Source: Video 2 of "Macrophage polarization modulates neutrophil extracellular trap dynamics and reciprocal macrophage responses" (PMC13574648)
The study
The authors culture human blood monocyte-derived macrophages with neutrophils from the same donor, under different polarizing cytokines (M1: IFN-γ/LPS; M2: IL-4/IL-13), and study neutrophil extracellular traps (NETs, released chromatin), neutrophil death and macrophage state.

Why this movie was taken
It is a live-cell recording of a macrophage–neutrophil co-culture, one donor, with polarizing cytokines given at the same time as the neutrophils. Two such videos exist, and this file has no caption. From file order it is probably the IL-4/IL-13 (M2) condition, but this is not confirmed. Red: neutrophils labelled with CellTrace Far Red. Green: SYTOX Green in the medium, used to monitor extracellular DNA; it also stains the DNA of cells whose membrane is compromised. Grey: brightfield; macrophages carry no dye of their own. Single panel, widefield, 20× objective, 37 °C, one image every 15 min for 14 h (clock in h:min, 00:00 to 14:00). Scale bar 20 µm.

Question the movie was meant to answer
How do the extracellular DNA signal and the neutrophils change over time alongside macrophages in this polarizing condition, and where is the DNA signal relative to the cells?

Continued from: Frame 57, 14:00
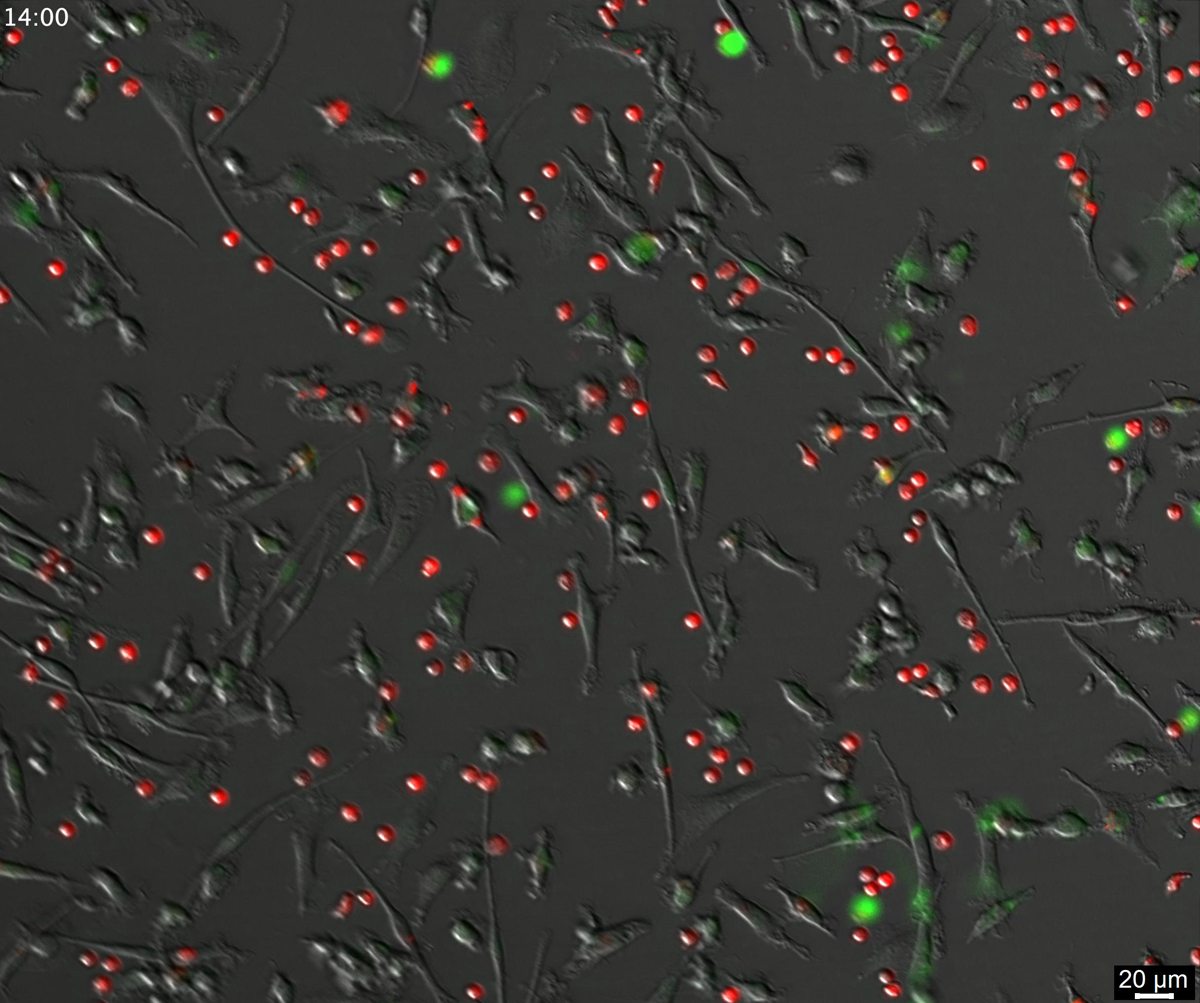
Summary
Macrophages and neutrophils from one donor share a dish in which CellTrace marks neutrophil protein and SYTOX marks DNA no longer protected by an intact membrane. Exposed-DNA sites rise from about ten at 00:00 to about 30 by 01:30, as leaky neutrophils appear or drift in; SYTOX brightness peaks near 01:00 and then falls. Clearance starts early. From 01:00, corpses held by macrophages lose SYTOX within one to two hours while CellTrace stays, and at upper left (03:15 to 04:30) and right (05:00 to 06:00) a corpse passes into a macrophage's outline. Free corpses do not dim: one drifts near the lower edge from 06:15 to 14:00 at full brightness. Larger anchored masses are stretched, one to nearly 100 µm between macrophages at 03:45, and fade mostly after 04:15. Macrophages go on capturing, splitting and carrying DNA to 14:00, although some contacts fail. SYTOX-negative neutrophils fall steadily from about 220 to 150, with no wave of lysis or NET release. Many macrophages end as shorter, rounded cells in clumps.

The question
Largely answered for this field. Exposed DNA is sparse, peaks in the first two hours and is several-fold lower by 07:00, with small local additions later. Most neutrophils still in view are intact throughout. The DNA occurs as compact, often doubly labelled corpses, some adrift, and as patches and strands on macrophages and their processes. Loss of SYTOX from held corpses, but not free ones, rules out bleaching and points to macrophage digestion; in other macrophages a membrane DNase acts at phagocytic cups before they close [PMC12970334, preprint]. Quenching in acidic compartments could add to it. A few deaths are caught nearly in place (04:00, 08:30, 10:45, 11:30), but SYTOX cannot separate NETs from leaky corpses. The paper's other co-culture recording, probably the second polarizing condition, shows the same course: a peak near 02:30, then decline, and neutrophils falling from about 275 to 160. With one field each and unconfirmed conditions, the cytokine effect stays untested; elsewhere, media from both M1 and M2 macrophages reduced induced NET release while IL-4 itself did not [PMC10511515].

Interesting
1. Macrophages shorten, round up and cluster between about 08:45 and 14:00, exposing bare substrate, and do so in the other recording too. A response to ingested neutrophils, culture conditions or imaging stress is therefore more likely than an effect of one cytokine pair. Test: image macrophages alone, with cytokines alone, and with neutrophils alone, using a viability dye.

2. A third of the CellTrace-bright neutrophils disappear without matching SYTOX accumulation. Macrophages probably engulf some with membranes sealed, a route SYTOX misses: CellTrace beads without SYTOX lie on a macrophage from 02:45 and travel in a spindle from 09:45. Confidence is moderate, because drift also removes cells. Test: count tracked cells with annexin V and a pH-sensitive neutrophil dye, with and without cytochalasin D.

3. Many surviving neutrophils sit in rows along macrophage processes (07:00, 14:00), and three stay beside one free corpse for almost 8 h. Adhesion might hold them, and perhaps support survival; the rows are visible, but their function is a guess. Test: block β2 integrins, and compare survival with contact and across a transwell.

